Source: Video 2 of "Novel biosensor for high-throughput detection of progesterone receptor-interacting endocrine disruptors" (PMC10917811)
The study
The authors built a mouse hepatoma cell line (Hepa1 Tet-off, derived from Hepa-1c1c7) as a biosensor for chemicals that interact with the progesterone receptor (PR). The cells express GFP-GR-PR: GFP fused to the N-terminal part of the human glucocorticoid receptor and the ligand-binding domain of PR. They also express mCherry-NF1, a red nuclear marker. Both are switched on by removing tetracycline.

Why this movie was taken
It is part of adapting the assay to live cells. The cells are treated with 100 nM progesterone, a natural PR agonist. Companion movies use RU-486 or vehicle (0.1% ethanol). This is a single panel showing only the GFP-GR-PR fluorescence (green); the mCherry channel is in the paired version. It is a single confocal plane, 40X objective, stated as 10-min intervals for 2 h in total. The file has 72 frames, more than that interval gives, so the time per frame is unsure. No scale bar or clock is visible in the frames supplied.

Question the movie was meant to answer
Does the distribution of GFP-GR-PR within living cells change during progesterone treatment, and if so how and when?

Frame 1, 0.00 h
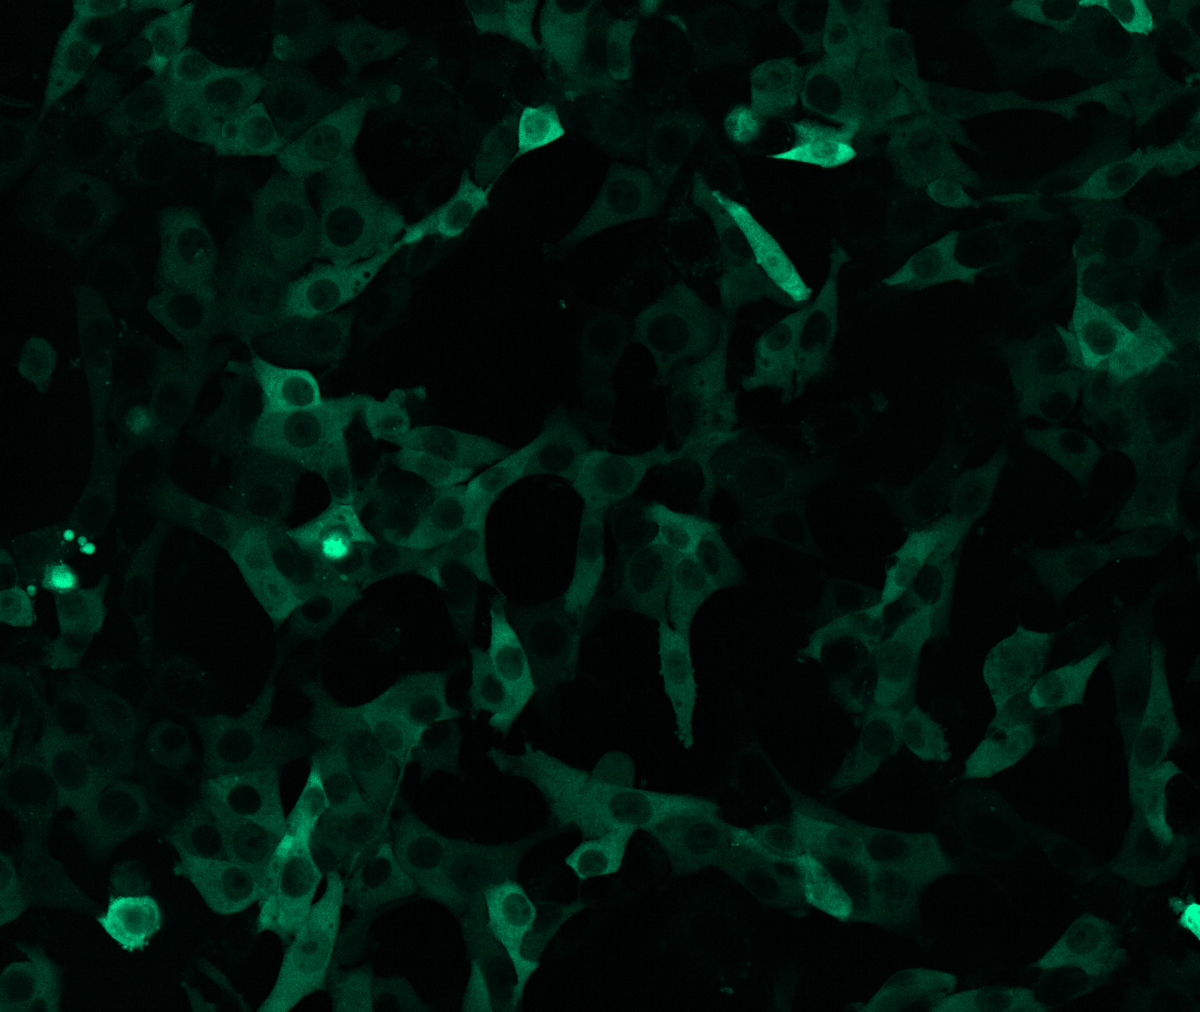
These mouse hepatoma cells carry a hybrid receptor whose resting address is the cytoplasm. GFP-GR-PR joins the N-terminal part of the glucocorticoid receptor to the hormone-binding domain of the progesterone receptor, so progesterone should control it. From other work, unliganded GR is held by Hsp90-based chaperone complexes in a form that can bind steroid but is mostly cytoplasmic, whereas native PR is often largely nuclear even without hormone. Progesterone diffuses through the plasma membrane, and its binding remodels the complex so that importins can carry the receptor through nuclear pores. The experiment asks whether 100 nM progesterone drives this move, and how fast.

The receptor is now in its hormone-free distribution: in most cells GFP fills the cytoplasm fairly evenly, while nuclei stand out as dim ovals, some with still darker spots that are probably nucleoli. The nuclei are not empty, so some receptor is probably already inside. If progesterone has been added, import has not yet visibly advanced. Expression varies widely between neighbours, as expected from uneven activity of the tetracycline-controlled promoter, so the nucleus-to-cytoplasm ratio within each cell is the useful readout. A few very bright, rounded cells and fragments are probably stressed or dying, and are poor guides to the response.

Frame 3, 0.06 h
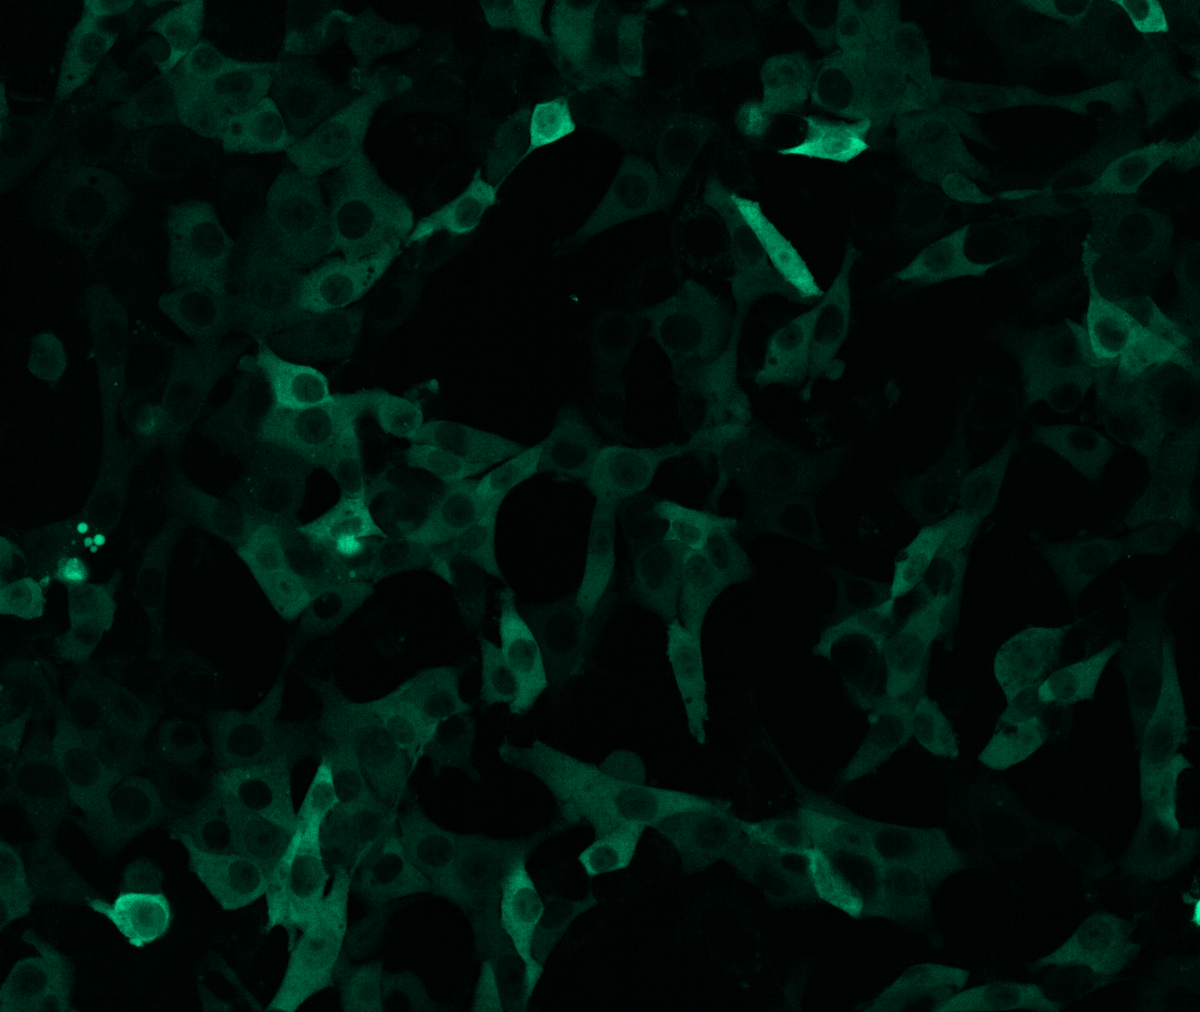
GFP-GR-PR is still held mainly in the cytoplasm, and no wave of nuclear import has begun. Nuclei remain darker than the surrounding cytoplasm in both bright and weakly expressing cells, so the lag does not depend on how much receptor a cell makes. If progesterone is already present, the receptor is probably still in its early steps: hormone entry and binding, then remodelling of the chaperone complex, none of which this marker can show. Late hormone addition or slow mixing would look the same, and the uncertain frame interval means the length of this lag cannot be trusted.

The cells themselves are active. The bright, rounded cell near the lower edge of the culture loses its rough, knobbly outline and shows a pointed process, which suggests it is alive and perhaps re-spreading rather than dying, as I suggested earlier. The bright cap on one cell dims, but a small focus change could explain that, so it is not evidence of receptor movement.

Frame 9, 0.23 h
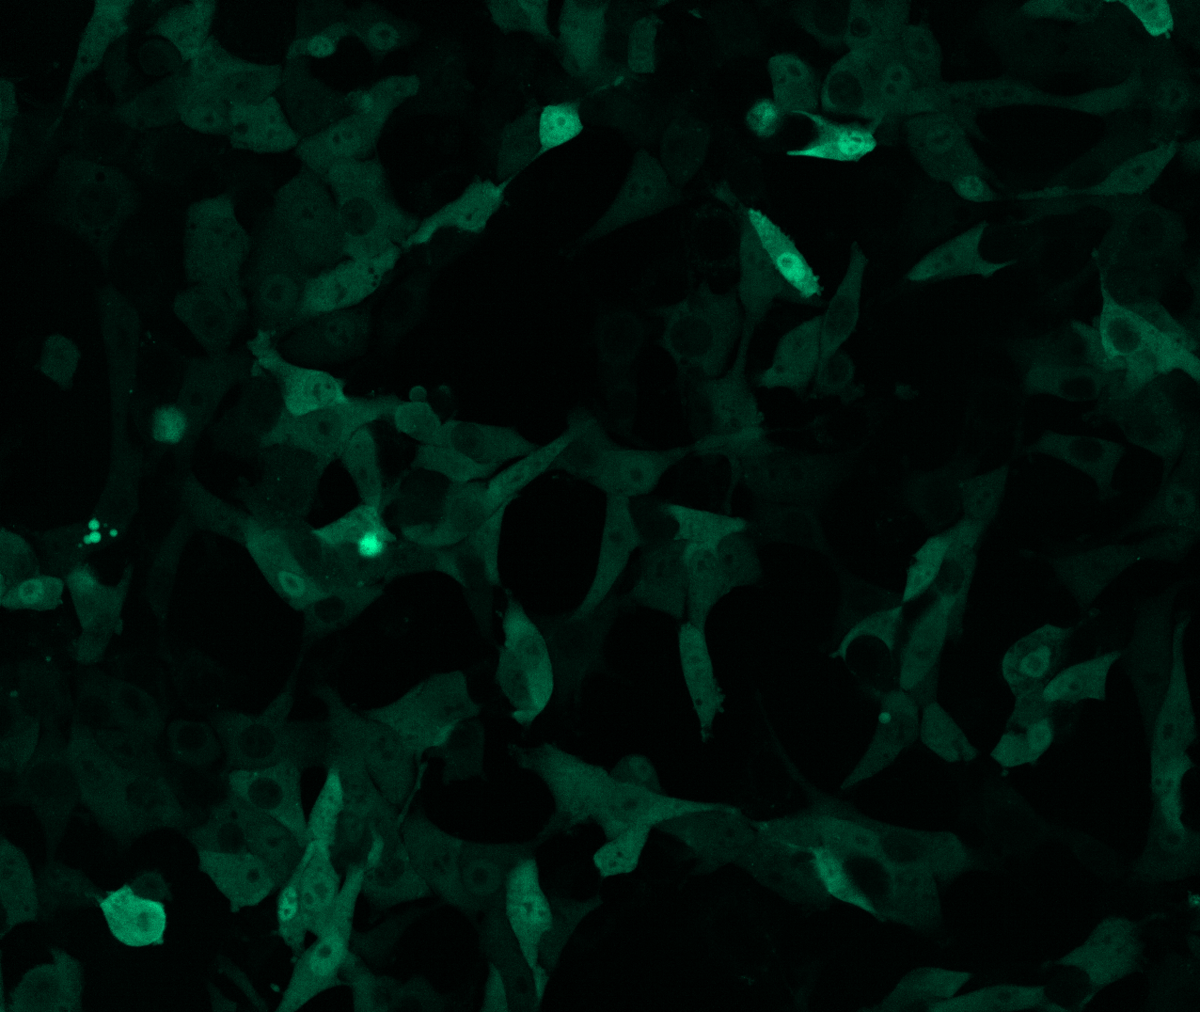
GFP-GR-PR is now moving into the nucleus, as expected if progesterone has bound the receptor and import outpaces export. The dim nuclei fill gradually, with the first clear cases about midway through this interval. In many cells the nucleus now matches the cytoplasm and its outline nearly vanishes. In others, such as the bright spindle-shaped cell, it has become the brighter compartment. Dark spots persist inside the filled nuclei, so the receptor enters the nucleoplasm but is largely excluded from what are probably nucleoli. Nuclei gain signal without the cytoplasm brightening, which fits redistribution of existing receptor better than new synthesis, and a focus shift alone would not produce this pattern.

The response is uneven: several cells keep clearly dark nuclei beside neighbours that have crossed over. Cell-to-cell differences in chaperone release or import capacity could explain this, but the movie cannot separate them. Considerable receptor remains cytoplasmic, so translocation is under way, not complete.

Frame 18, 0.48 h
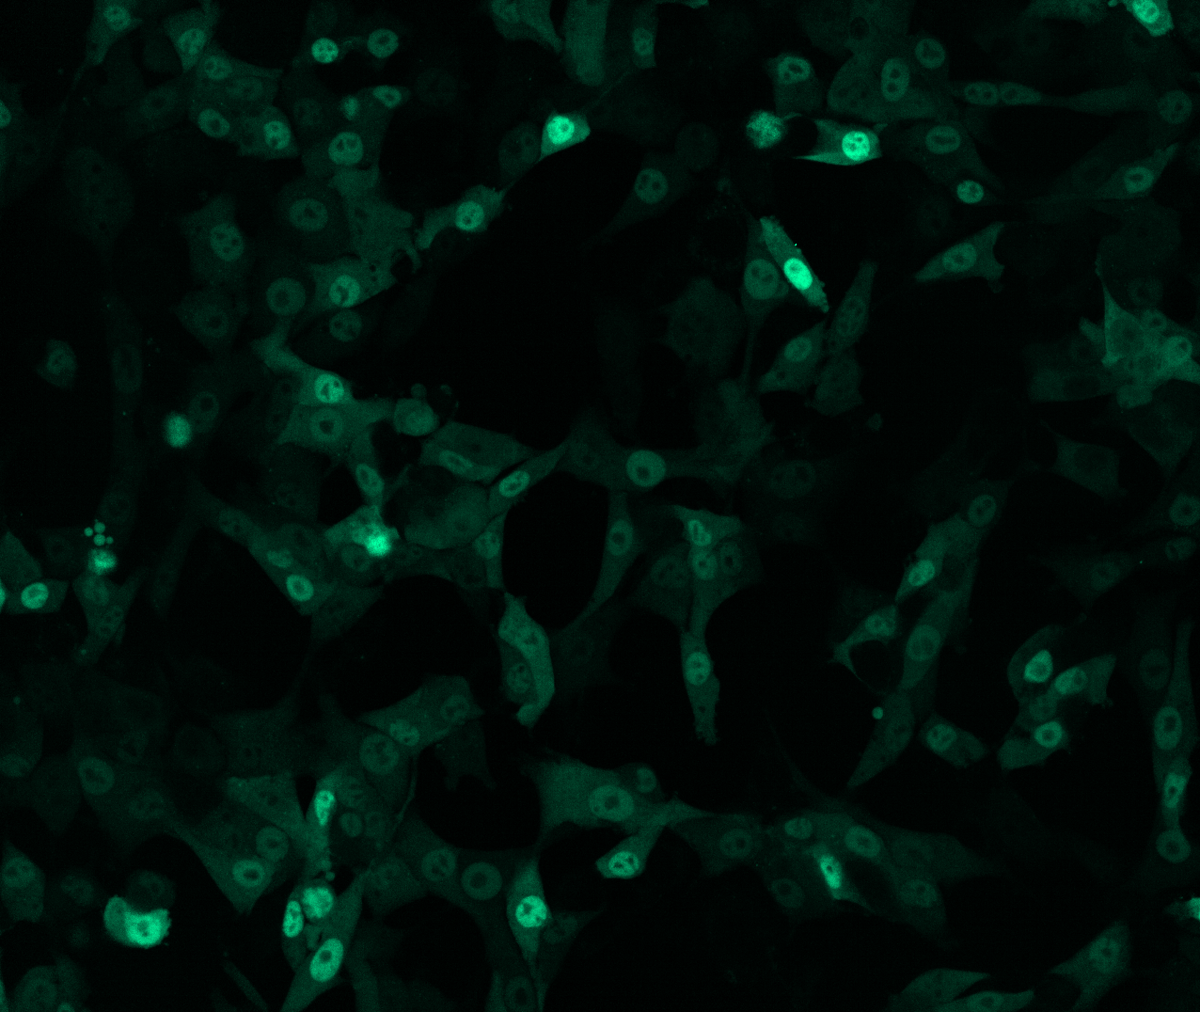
Most of the responding receptor pool is shifting toward the nucleus, which has become the brighter GFP-GR-PR compartment in about four cells in five. The median nucleus-to-cytoplasm ratio rises from about 0.9 to 1.6 across the interval, as nuclei fill steadily and cytoplasm dims in many of the same cells, such as the bright spindle-shaped one. This reciprocal change strengthens the case for relocation of existing receptor over new synthesis. In the study's vehicle movie the ratio stays near 0.5 throughout, so the shift depends on progesterone rather than on time or illumination. Binding to chromatin may help retain receptor inside, though this signal cannot show it. The probable nucleoli now stand out as sharp dark gaps.

Strong and weak expressers both respond, and many nuclei that were dark or matched have crossed over, so much of the earlier unevenness was timing rather than failure to respond. About a fifth of cells still lack a brighter nucleus, so the shift is incomplete.

The bright, rounded cell near the culture's lower edge now concentrates signal in its nucleus, further evidence that it is alive. In the crowded bright group beside it, one strong responder behaves differently late in the interval: it rounds up and blebs, and its freshly filled nucleus shrinks a little and loses its nucleolar gaps. It may be dying or entering division.

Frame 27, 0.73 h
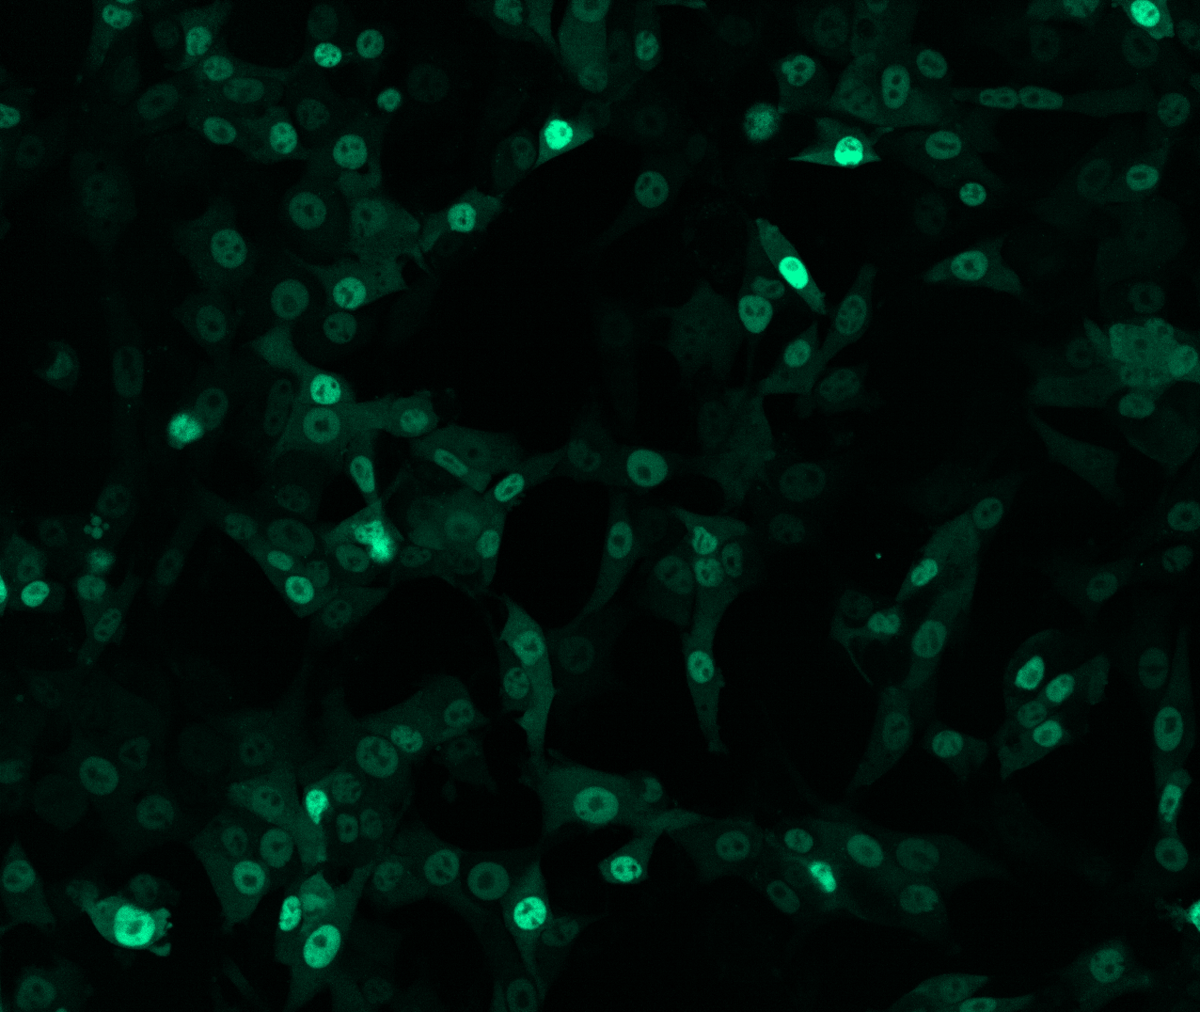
GFP-GR-PR continues to accumulate in nuclei while the cytoplasm drains, so net import has not yet reached a plateau. The change is gradual rather than a new burst: the median nucleus-to-cytoplasm ratio climbs from about 1.6 to 2.4, and nearly every measured cell now has the brighter nucleus. Weakly expressing cells that were nearly uniform show distinct nuclei. Beside the central gap, two nuclei emerge in what looks at first like one elongated cell. A boundary runs between them and their nuclear-marker levels differ, so they are probably a bright elongated cell and a dimmer neighbour pressed against it; the dimmer cell empties its cytoplasm sooner. These late crossings support slower kinetics, rather than outright unresponsiveness, as the explanation for many laggards. The probable nucleoli remain dark.

The bright cluster near the right edge contains several overlapping cells. Some of its nuclei already outshine their cytoplasm, while the largest only nears it, so the cluster is slow and uneven rather than blocked.

The bright, rounded cell near the lower edge has a sharply bright nucleus but also surface blebs, so its import machinery appears to work, though I cannot call it healthy. The nearby cell that rounded up earlier goes the other way: its nucleus loses most of its GFP, leaving a fading compact patch, while the nuclear marker stays in one rounded body. No daughter cells form, so it is more probably dying than dividing.

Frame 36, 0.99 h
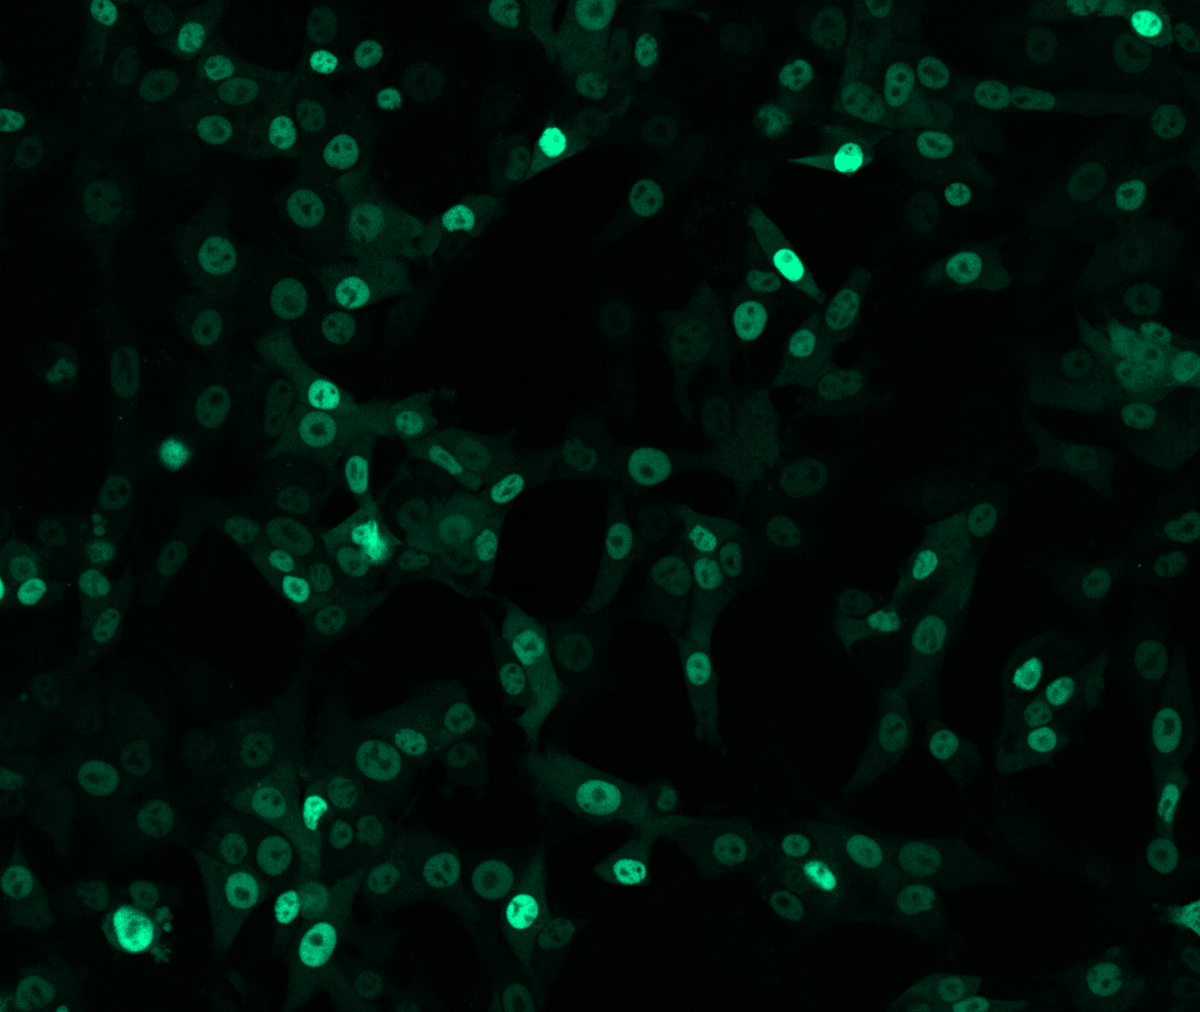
GFP-GR-PR is still shifting from cytoplasm to nucleus, but the response is now mostly deepening in cells that had already crossed over; the median nucleus-to-cytoplasm ratio goes from about 2.4 to 3.2. Cytoplasm dims further around many nuclei, with no abrupt step, as expected if a shrinking cytoplasmic pool is feeding import. The rise is slowing, though the brightest nuclei look close to saturated on display and could hide further gain.

The latest responders are informative. The large nucleus inside the bright cluster near the right edge now separates from its cytoplasm, with its nuclear-marker signal unchanged, so slow import rather than a better focus explains it. Faint nuclei also appear in the pale triangular cell below it and in some weak expressers. Probable nucleoli remain dark.

The blebbing cell near the lower edge has rounded up and lost much of its surrounding cytoplasm, with small fragments beside it. Its nucleus is intact and keeps a dark nucleolar gap, so it may be stressed but is not clearly dying. The nearby cell that had already lost most of its nuclear GFP folds its nucleus and then blurs out of this plane, probably as it lifts off; most other neighbours show no such change.

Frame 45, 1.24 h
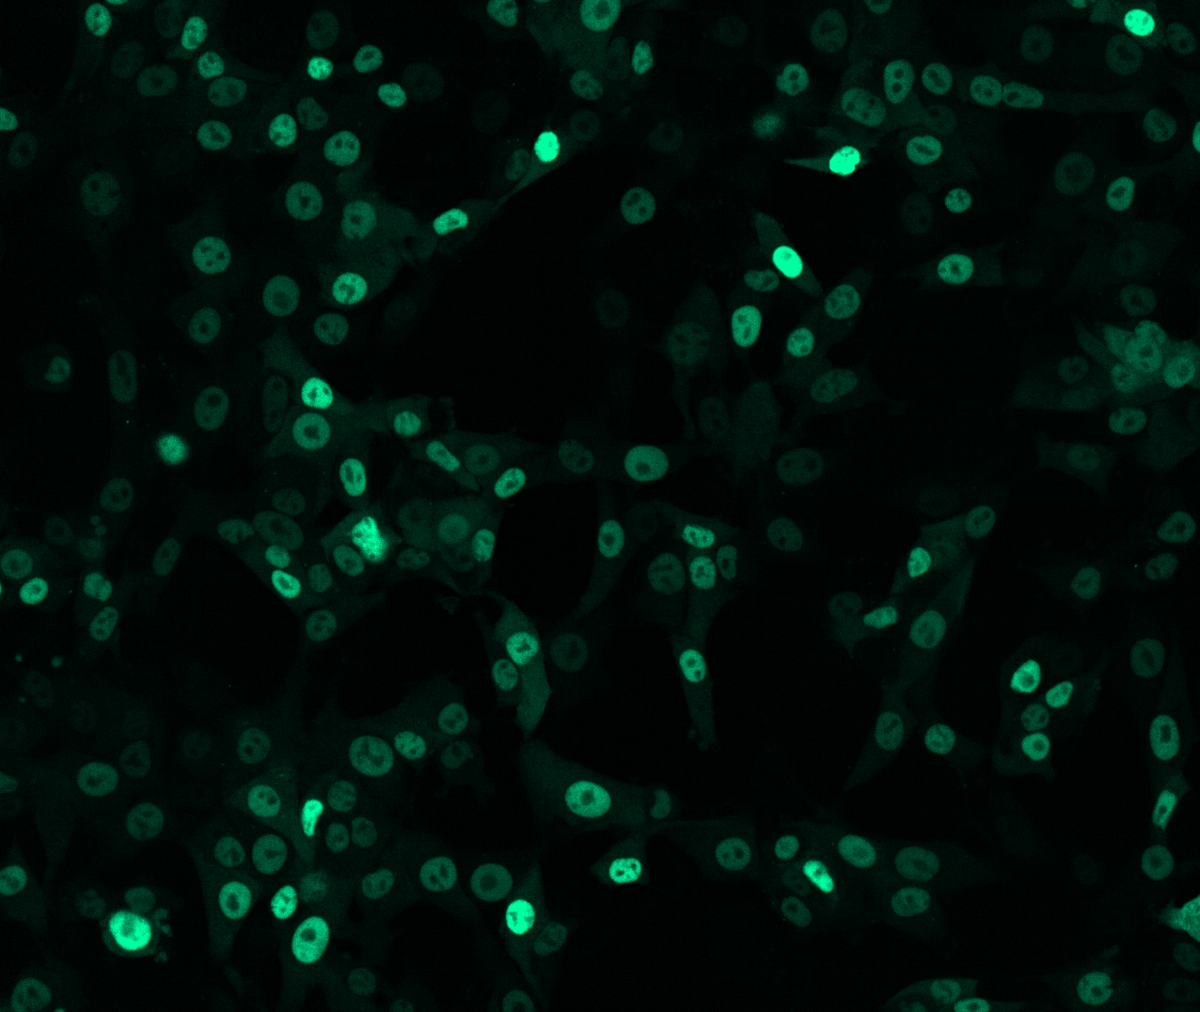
GFP-GR-PR is approaching a mostly nuclear state: net import continues, but more slowly, and the median nucleus-to-cytoplasm ratio rises from about 3.2 to 3.9. Cytoplasm thins a little further around nuclei that stay bright, as in the spindle-shaped cell. Bleaching alone should dim both compartments, and the ratio is flat in the vehicle movie, so a shrinking cytoplasmic pool fits better. From work on GR, import takes minutes whereas export takes many hours (PMC11661806). If the hybrid behaves alike, import is probably slowing because little cytoplasmic receptor is left, more than because export has caught up.

Nuclei separate more clearly from cytoplasm in the cluster near the right edge and in the pale triangular cell below it, which supports slow kinetics. The bright elongated cell beside the central gap still gains nuclear signal, but its cytoplasm no longer drains. In the crowded group left of the central gap, the irregular bright patch is two things: a compact nucleus, marked in the paired nuclear-marker movie, and a bright blurred body overlapping its edge, probably part of a cell lying above. One granular cell right of centre still shows no nucleus, and the nuclear marker shows none in this plane either.

The blebbing cell remains rounded with fragments nearby, but its nucleus looks intact.

